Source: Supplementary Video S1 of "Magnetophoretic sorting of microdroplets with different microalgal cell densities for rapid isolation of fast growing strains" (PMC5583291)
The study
The authors encapsulate cells of the green microalga Chlorella sorokiniana UTEX 2714 (2-5 µm) in water-in-oil droplets with dextran-coated superparamagnetic iron oxide nanoparticles, and test how droplets with different cell loads move past a permanent NdFeB magnet.

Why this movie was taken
It records a mixture of three droplet types in the channel with stepwise widening (2, 4, 6 degrees). Droplets are about 160 µm wide, made from suspensions of 0 (empty), 1.0 × 10^9 (low-density) or 2.0 × 10^9 (high-density) cells per mL, all with the same nanoparticle concentration. They are carried in FC-40 oil towards nine outlets at 200 µm intervals (right of frame), numbered from 1, nearest the magnet. Colour microscope view, one panel; no fluorescent marker. The authors tell droplet types apart by colour intensity, which reflects cell number. The magnet's side is not marked in the frames seen; no clock or scale bar is visible there, and the video's frame interval is not stated.

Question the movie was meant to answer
What paths do droplets of each type take through the widened channel, and which outlets do they enter?

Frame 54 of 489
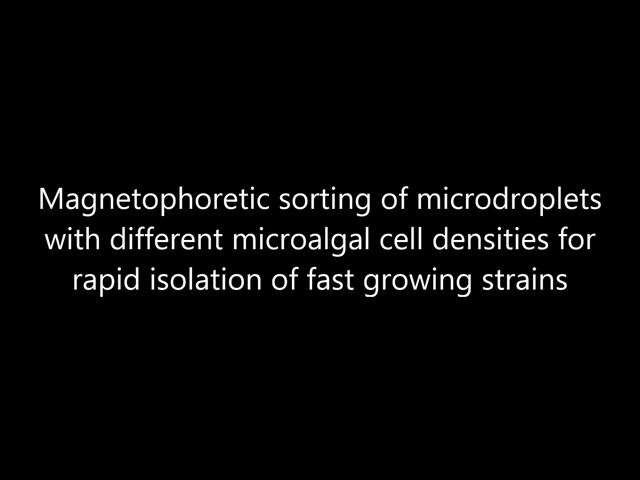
The system is a population of *Chlorella sorokiniana*, a 2-5 µm unicellular green alga that lives by photosynthesis and multiplies by dividing inside the mother wall and releasing daughter cells. Aqueous droplets in FC-40 oil confine the cells, so in a screen the descendants of a fast-growing founder would stay together and cell load could stand in for growth. Here the loads were set in advance with empty, low-density and high-density suspensions, so the movie tests the sorting readout and not growth itself. If the roughly 160 µm droplets are near-spherical, they should carry about 2,000 or 4,000 cells on average; chlorophyll should make fuller droplets more deeply coloured.

Every droplet type has the same nanoparticle concentration. The magnet pulls on the particles, oil drag resists, and the widening channel slows the flow and spreads the paths toward nine outlets. Cells are essentially non-magnetic, so they probably weaken deflection by taking the place of particle-laden fluid, as shown for single diatoms in smaller droplets (PMC6190288). If so, empty droplets should move furthest toward the magnet and high-density ones least, although particles binding to cells could complicate this.

No cells or droplets are visible yet: the title card only states the aim, isolating fast-growing strains, so sorting cannot be judged.

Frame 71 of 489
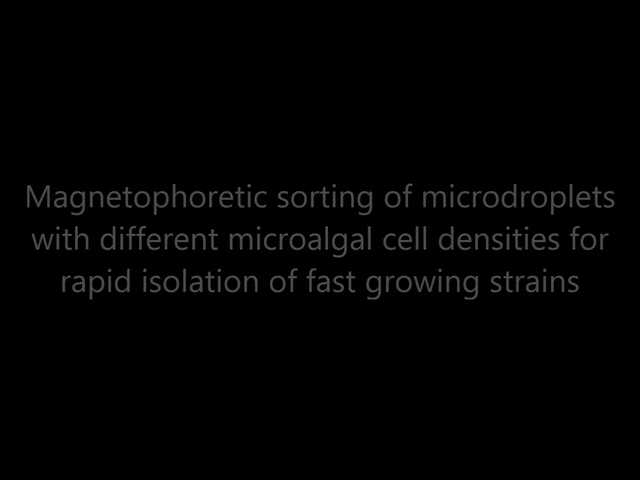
The algae and their droplets have not come into view. The title card is only fading out, so this interval says nothing about cell load, droplet paths or outlet choice.

The size of the expected effect is worth weighing first. Viscous oil drag probably dominates inertia for droplets this small, leaving sideways speed set by magnetic pull against drag, so the cells' mass should hardly matter. Displacement of particle-laden fluid may also be modest here. In a related device, one diatom about 40 µm wide in a 70 µm droplet cut the deflection by about 16% (PMC6190288), but if typical *Chlorella* cells are 3-4 µm across, even the high-density load would fill only about 3-7% of a droplet. A large separation between types would therefore suggest something more, such as a steep field that amplifies small differences, nanoparticles associating with cells, or a cell-dependent change in droplet size or drag. The first droplets should begin to test this, provided the types are of similar size.

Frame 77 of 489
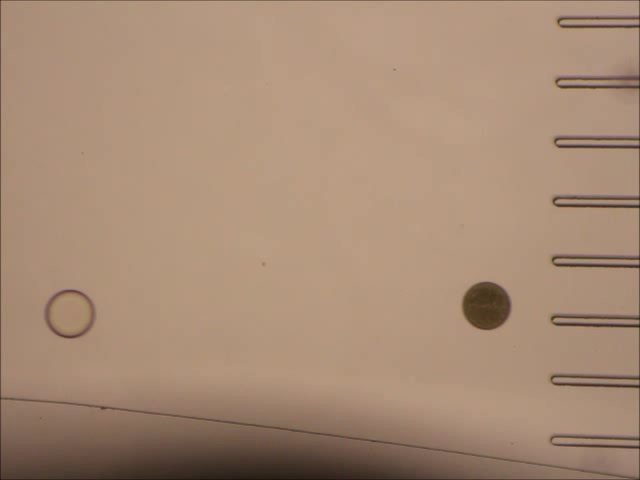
Algal cells are now in view as cargo: one droplet near the outlets is dark throughout, while one upstream is almost clear and is probably empty. Both should hold the same nanoparticle concentration, so the darkness comes mainly from cells, through pigment absorption and scattering. Even at a few percent of the volume, 3-4 µm cells would overlap in projection: a line through the middle would cross roughly two to four at high load, or one to two at low. The dark droplet is probably high-density, but a second loaded type is needed for comparison.

Both droplets are about 162-164 µm across, judged by outlet spacing, so no size difference would bias this pair. The loaded droplet faces the third full-width outlet from the visible sloping wall, leaving aside the narrow gap beside that wall, but has not entered it. The clear one is still far upstream, so their positions cannot yet be compared as deflections. The shadow beyond that wall may mark the magnet's side, but this is unconfirmed.

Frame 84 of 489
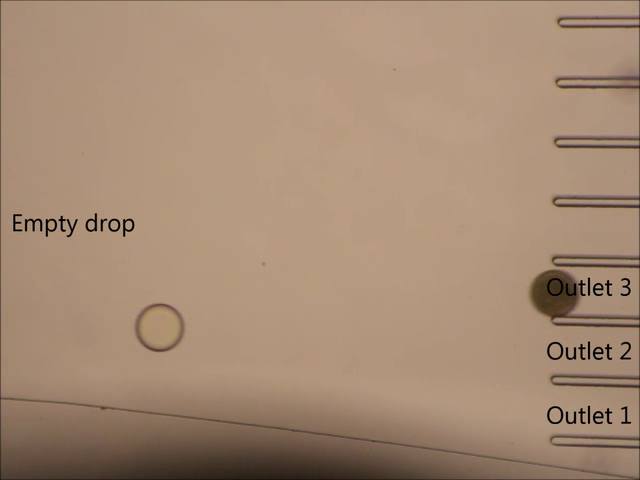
The algae-laden droplet is committing to outlet 3, while the droplet without algae, now labelled empty, is already drifting nearer the magnet-side wall. The labels place outlet 1 toward the sloping wall, supporting that as the magnet's side.

The empty droplet travels roughly 300 µm downstream and 45 µm toward the magnet. The wall itself falls only about 33 µm over that stretch, so the spreading oil can explain much of the shift but not all of it, and the droplet already faces outlet 2 far upstream of the partitions. This fits stronger attraction without cells, although entry position and earlier path also matter.

The loaded droplet hardly moves sideways until it meets the partition between outlets 2 and 3. It slows there, then slides about 50 µm away from the magnet into outlet 3's mouth. Contact and local oil flow probably drive that final step, making outlet number a coarse readout of cell load.

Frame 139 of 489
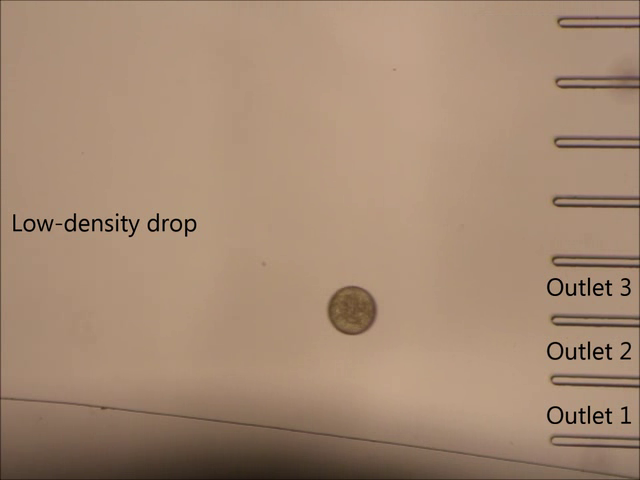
The empty droplet ends its run in outlet 1, while a low-density droplet follows a path farther from the magnet. At the same distance downstream, the low-density droplet sits about 155-165 µm, some four-fifths of an outlet width, farther out. The two are alike in size, about 165 µm, so size does not explain the gap. The algae make the low-density droplet mottled and lighter than the earlier dark one, which has gone down outlet 3, supporting high density for that droplet.

The empty droplet's path is steeper than the wall, so spreading oil alone cannot explain it. It also steepens downstream, probably as the pull strengthens closer to the magnet, with partition flow helping at the end. The low-density droplet descends less steeply, closing on the wall by only about 15 µm, but is still curving magnetward, apparently bound for outlet 2, which it has not reached. Much of its offset was there on entry, so cell load probably acts upstream, perhaps through nanoparticle–cell association. This is one droplet per type so far.

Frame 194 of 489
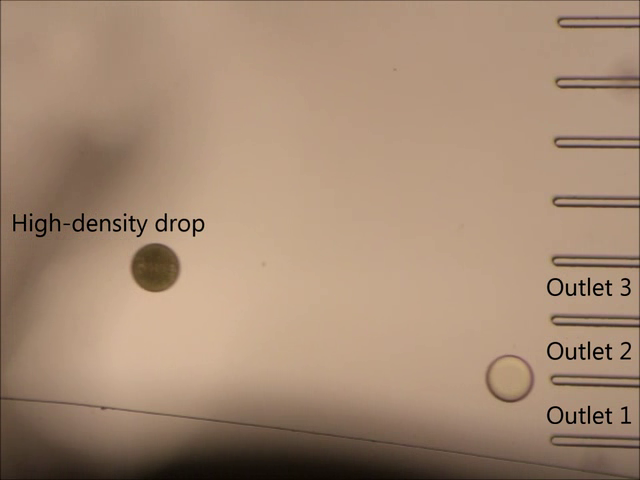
The algae-bearing droplets are keeping to paths farther from the magnet, so cell load is still being read out as position. The low-density droplet finishes its magnetward drift and enters outlet 2. A second empty droplet runs about 25-45 µm farther out than the first did, yet still 110 µm nearer the magnet than the low-density one upstream and about 145 µm nearer close to the outlets, while slowing as it nears the partitions. A high-density droplet, its cells making it dark throughout, enters farther out and descends least steeply. At matched positions it trails the empty droplet by about 155 µm, then 175 µm, so magnetward drift still differs within view.

The sorting is not perfectly sharp: this empty droplet aims at the partition between outlets 1 and 2, so its outlet is undecided.

Binding of particles to algae would not by itself explain the weaker response, because particles attached to cells inside a droplet still pull on it. Binding would have to weaken their combined magnetic response, or cell-bearing droplets would have to contain fewer particles. The movie cannot distinguish these.

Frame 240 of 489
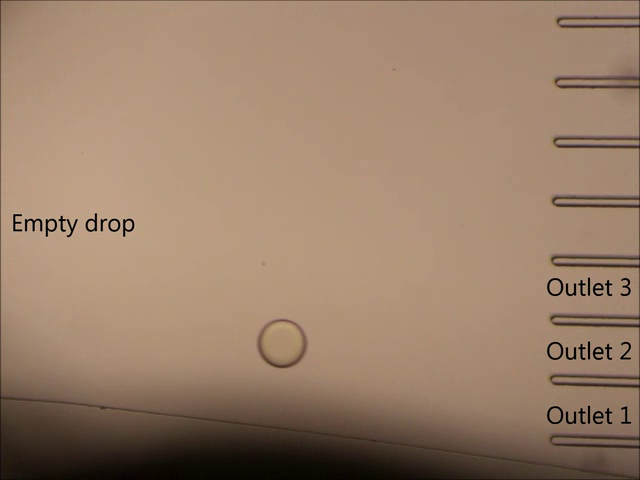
The algae's effect on droplet path is proving repeatable: a second high-density droplet enters outlet 3 and a second empty one enters outlet 1. With one low-density droplet in outlet 2, each step in cell load shifts the exit by one outlet. Low to high is a twofold difference, about one population doubling, although the cells were loaded rather than grown here.

The high-density droplet does not close on the sloping wall at all; its distance from it widens by about 30 µm, so spreading oil probably accounts for most of its drift. Oil away from the wall probably turns less steeply than the wall does, so this path may still hide some magnetic pull. A third empty droplet closes on that wall by about 25 µm. At matched positions, its lead toward the magnet grows from about 185 to 210 µm, supporting a stronger magnetic response without cells.

The partitions then round off position. The undecided empty droplet slips magnetward into outlet 1, while the high-density one, partly overlapping a partition's line, shifts about 45 µm the other way into outlet 3. The third empty droplet has not reached an outlet.

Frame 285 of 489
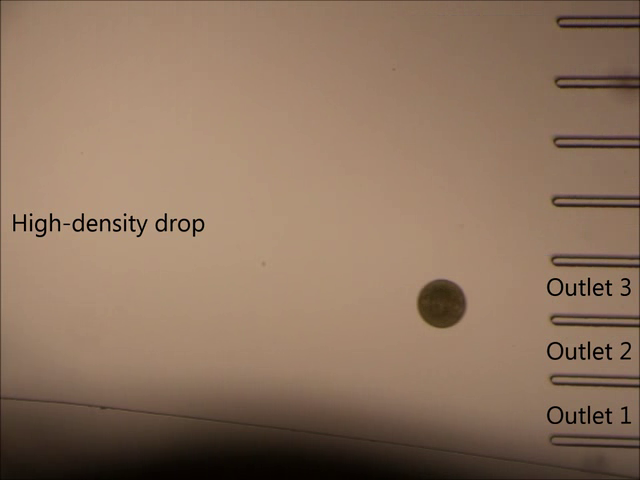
The algal load is still setting each droplet's path: the third empty droplet enters outlet 1, as the previous two did, while a third high-density droplet crosses well outside it and is not yet in an outlet. At matched positions, the empty droplet's lead toward the magnet grows from about 195 to 225 µm. The high-density droplet again fails to gain on the sloping wall, its distance widening by about 20 µm, so its net magnetic drift looks small here. The empty droplet's exit is less clear-cut: it slows facing the partition between outlets 1 and 2, nearly centred on it, then slips about 85 µm magnetward and speeds up inside outlet 1.

The algae are not spread evenly in the high-density droplet: a paler streak runs along its midline in the direction of travel and persists across the field. The first two high-density droplets show the same streak, so it belongs to the type and not to one droplet. *Chlorella* has no flagella, so the cells cannot swim into this pattern. Drag from the surrounding oil probably drives paired circulation that sweeps them off the midline, though magnetic particle movement could contribute.

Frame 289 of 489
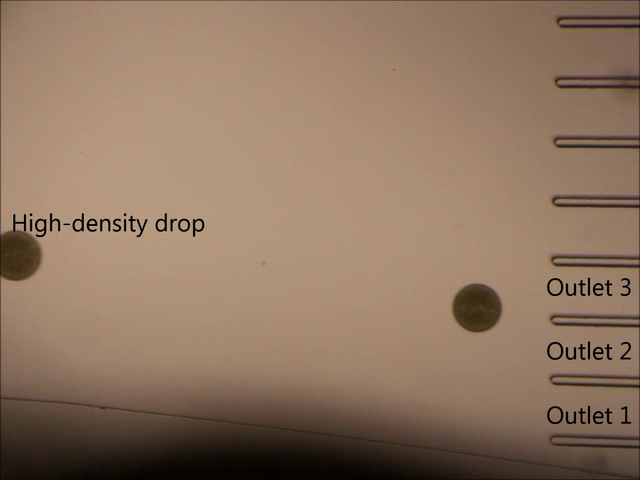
The third high-density droplet is being carried mainly by the spreading oil rather than pulled across it. Over about 120 µm of travel it shifts only about 15 µm toward the magnet, no more than the wall itself falls, so its heavy algal load still goes with little net magnetic drift. It now faces outlet 3, but its magnet-side edge overlaps the line of the partition between outlets 2 and 3, and its leading edge is still about 170 µm short of that partition.

A second algae-bearing droplet enters upstream, at almost the same distance from the wall. Its cells make it as dark as the first, even though it is only partly in view, so it is probably another high-density droplet; matching load and matching entry position fit together. It moves roughly a quarter to a third faster than the leading droplet, consistent with flow slowing as the channel widens, which gives the magnet more time to act.

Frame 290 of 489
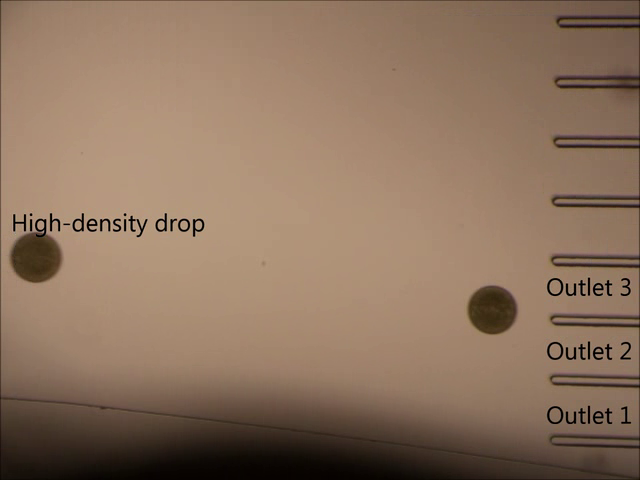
The trailing droplet's algal load is confirmed as high-density: fully in view, it is as dark throughout as the leading one, with only faint internal streaks. Matching darkness implies a similar cell number, and both entered at similar distances from the wall.

Both droplets are still mostly following the oil. The trailing one advances about 65 µm and the leader about 50 µm, each shifting only about 5-7 µm toward the magnet. Those small shifts roughly match the local wall slope, which is gentler upstream, so neither shows clear extra magnetic drift over this short step.

The leader's front edge has closed to about 115 µm from the partition between outlets 2 and 3. Its centre remains on the outlet 3 side, but its edge overlaps the partition's line and it has not begun turning away. Probably only the flow dividing close to the tip will shift it.

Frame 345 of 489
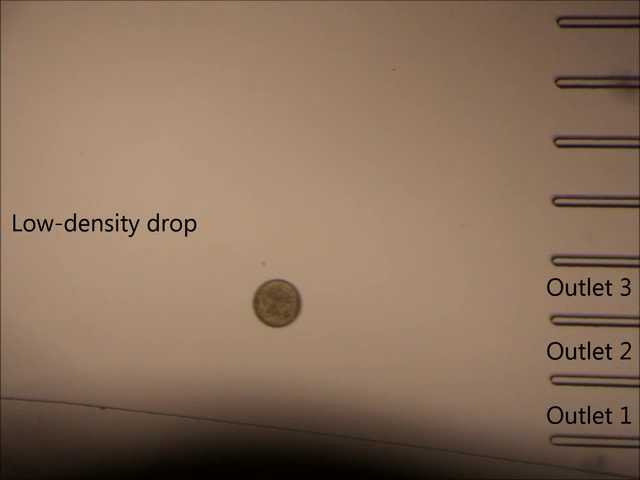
The algae's load is still sorting droplets reproducibly: the third and fourth high-density droplets both take outlet 3, matching the first two. The partition finishes the job, as each droplet slows almost to a halt against its tip and then turns about 60-65 µm away from the magnet. The final shift is equally large in both, so it comes from the partition and its dividing flow and not from the droplet's load.

A second low-density droplet follows, its fewer pigmented cells leaving it pale and mottled. At matched positions it runs about 50 µm nearer the magnet than the fourth high-density droplet, growing to about 70 µm, so lower load goes with stronger net magnetic drift within view. The two are alike in size. It appears headed for outlet 2, close to that partition, but has not arrived.

The mottling is about 10 µm in grain and changes from one frame to the next, which fits cells stirred by internal flow. It need not mean clumping: with only one or two cells along each line through the droplet, chance overlap alone would look uneven.

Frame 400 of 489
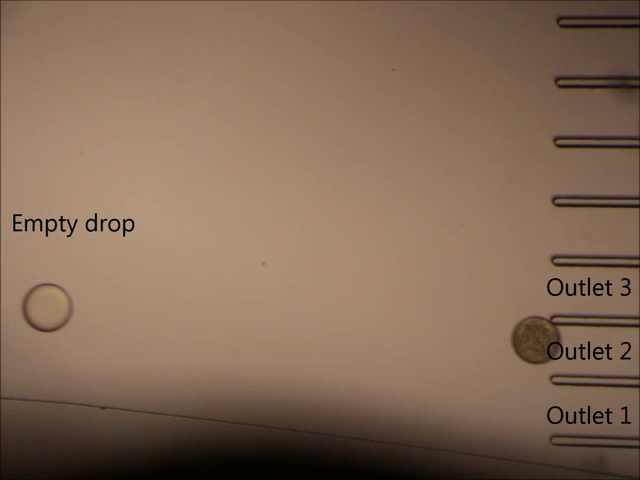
The algal load is setting the path very reproducibly: a second low-density droplet enters outlet 2, and a third retraces its track to within about 10 µm at matched positions, reaching the same outlet's mouth. The third is not fully inside; its outer edge meets the partition between outlets 2 and 3, but its centre lies on the outlet 2 side. Its cells' mottling keeps rearranging while its course stays steady, so internal stirring hardly seems to affect steering.

A fourth empty droplet enters about 120 µm nearer the magnet than the third low-density one did, so cell load again acts largely upstream.

The one-outlet steps hide unequal shifts in path. Empty to low is about 120-125 µm on entry and about 160 µm near the partitions; low to high is only about 40-45 µm on entry, growing to about 90 µm. The cells' effect may saturate, but magnetic pull that rises toward the magnet could also exaggerate the empty droplets' lead. The outlet 2 versus 3 choice therefore depends on where that partition sits.

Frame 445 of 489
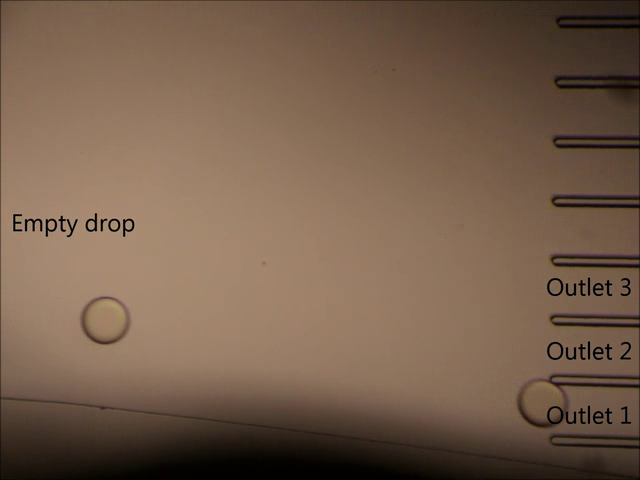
Without algae, the droplet again gives its full magnetic response: the fourth empty droplet closes on the magnet-side wall by about 50 µm as it slows along the widening channel. Its exit is still a near thing. About 180 µm short of the partition between outlets 1 and 2, its centre sits slightly on the outlet 2 side, yet it then swings about 75 µm magnetward, slowing at the tip, into outlet 1's mouth. Magnetic pull, probably strongest here, and oil dividing around the tip probably act together, so all four empty droplets favour outlet 1 with little margin.

A fifth empty droplet follows within about 15 µm of that track at the one matched position, but its outlet is undecided. Both empty droplets look evenly clear, although they carry the same nanoparticles. The loaded droplets' mottling therefore comes from algae, or from aggregates that form only with cells, which would fit an altered magnetic response but does not prove it. The third low-density droplet completes its exit down outlet 2, so all three of that type have gone the same way.

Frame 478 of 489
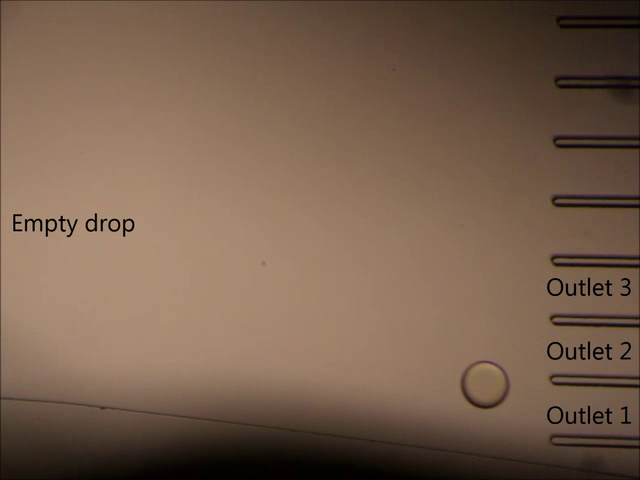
The fifth empty droplet shows the cell-free magnetic response again, closing on the magnet-side wall by about 50 µm as it travels some 1.3 mm. It slows by roughly a quarter and its path steepens slightly, fitting slower oil and a stronger pull near the magnet, though spreading oil still supplies most of the sideways shift. Its contents stay clear, without the mottling seen with algae.

Its outlet is not settled: the centre lies only about 10 µm on the outlet 1 side of the line between outlets 1 and 2, still about 220 µm short of the tip. Earlier empty droplets turned into outlet 1 from similar positions, so it probably will too. The fourth has passed fully down outlet 1, making four empty exits there out of four.

In a real single-founder screen, random loading would leave many droplets empty, so diverting them matters. A founder would need about 11 or 12 doublings to reach these low or high loads, growth this movie does not test.

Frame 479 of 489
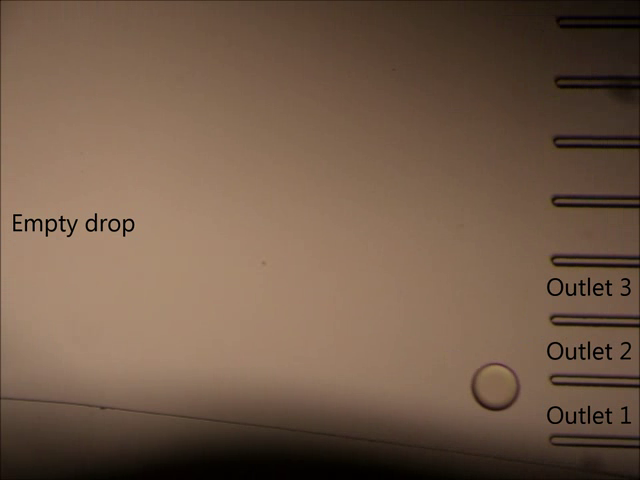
The cell-free droplet keeps edging toward the magnet, which makes outlet 1 more likely but does not settle it. In this one short step it travels about 35 µm downstream and 7 µm magnetward. That is slightly steeper than the nearby wall, fitting a magnetic pull added to the spreading oil, though the excess is too small to measure reliably here.

Its centre now lies roughly 20 µm on the outlet 1 side of the partition's line, about 185 µm short of the tip. At a similar distance the fourth empty droplet was still slightly on the outlet 2 side, yet swung into outlet 1's mouth, so this one starts the final turn with a little more margin. That turn has not begun, and its outer edge still overlaps the partition's line. Oil dividing around the tip will probably complete the choice, helped by the magnet.

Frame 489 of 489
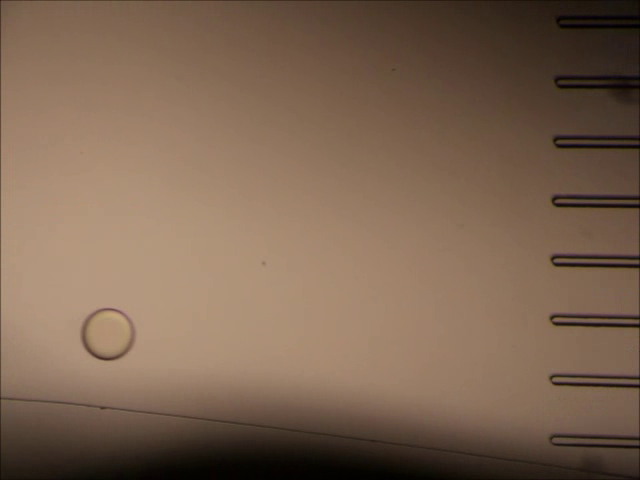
The cell-free droplet gives the same readout as before: the fifth empty droplet enters outlet 1. It swings about 70 µm magnetward as it passes the partition tip, then roughly doubles its speed and runs straight near the middle of the outlet. Because the sideways drift stops once walls enclose it, the confined oil now sets its course, while the magnet and dividing flow probably made the choice.

A sixth clear, apparently cell-free droplet enters and travels about 1.3-1.4 times as fast as the fifth did near the partitions, as expected upstream. It is about 180 µm across, some 10% wider than the 161-167 µm of every droplet before it, and runs 35-45 µm nearer the magnet than the fifth did at matched positions. For a fixed particle concentration, pull rises with volume and drag with radius, so the extra size would be expected to add to its deflection. It closes on the magnet-side wall by roughly 20 µm, but the movie ends long before its outlet is decided.

In all, five empty droplets went down outlet 1, three low-density down outlet 2, and four high-density down outlet 3. Algal load therefore predicts path reproducibly in this small sample, while why cells weaken the magnetic response, and whether growth would give the same sorting, remain untested here.

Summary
Droplets of nanoparticle fluid carry *Chlorella* cells in oil past a magnet. Particles pull each droplet magnetward, oil drag resists, and the widening channel slows the flow and spreads the paths. Pigment and scattering make cell load visible: empty droplets pass almost all the light, low-density ones are mottled and pass about 55%, high-density ones about 35%. The cells were loaded in advance, so the movie tests sorting, not growth.

After the title card, droplets appear at frame 77. A high-density droplet moves into outlet 3 from frame 84, an empty one passes down outlet 1 around frames 119-123, and a low-density one down outlet 2 around frames 157-162. Later droplets repeat these exits through frame 489. Much of the separation exists on entry, so cell load probably acts upstream, then grows within view. Near the partitions, dividing oil turns position into a discrete outlet. No clock gives elapsed time.

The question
Empty droplets run nearest the magnet, closing on its wall, and go to outlet 1 (five; frames 119-123, 199-203, 266-270, 445-449, 484-487). Low-density droplets take intermediate paths to outlet 2 (three; frames 157-162, 370-373, 401-405). High-density droplets stay farthest out, do not close on the wall, and take outlet 3 (four; frames 84-88, 231-235, 298-302, 337-342). All twelve are seen inside their outlets. Tracks of one type mostly repeat to within about 5-20 µm (standard deviation).

The movie answers the outlet question clearly for this small sample, but the path question only partly, because upstream deflection is out of view. Several droplets choose close to a partition, and a sixth clear droplet remains unresolved at frame 489. Why cells reduce deflection is not shown.

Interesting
Cell load shifts the path unequally: empty to low by about 125 µm on entry and 160 µm near the partitions, low to high by about 40 then 90 µm. In a related device a cell lowers the pull by displacing particles (PMC6190288). Here 3-4 µm cells would displace only 3-7%, which looks too little for a 250 µm empty-to-high gap unless a steep field amplifies it; particle association or saturation may contribute. I am confident of the pattern but not the cause. Graded loads, cell-sized inert beads and magnetometry of mixtures would test it.

All four high-density droplets carry a paler midline streak that persists in transit, while the low-density mottling rearranges from frame to frame. These non-flagellated cells are probably stirred by paired internal flow; clumping is not needed to explain the mottling. High-magnification imaging with and without nanoparticles or magnet would separate the causes.

Droplet size does not explain the sorting: the twelve sorted droplets are all 161-167 µm wide, with no difference by type. The sixth clear droplet is the exception, about 180 µm wide and 35-45 µm nearer the magnet than the fifth. Magnetic drift should rise roughly with diameter squared, so size could mis-sort droplets in a less uniform sample; sorting deliberately mixed sizes would test it.

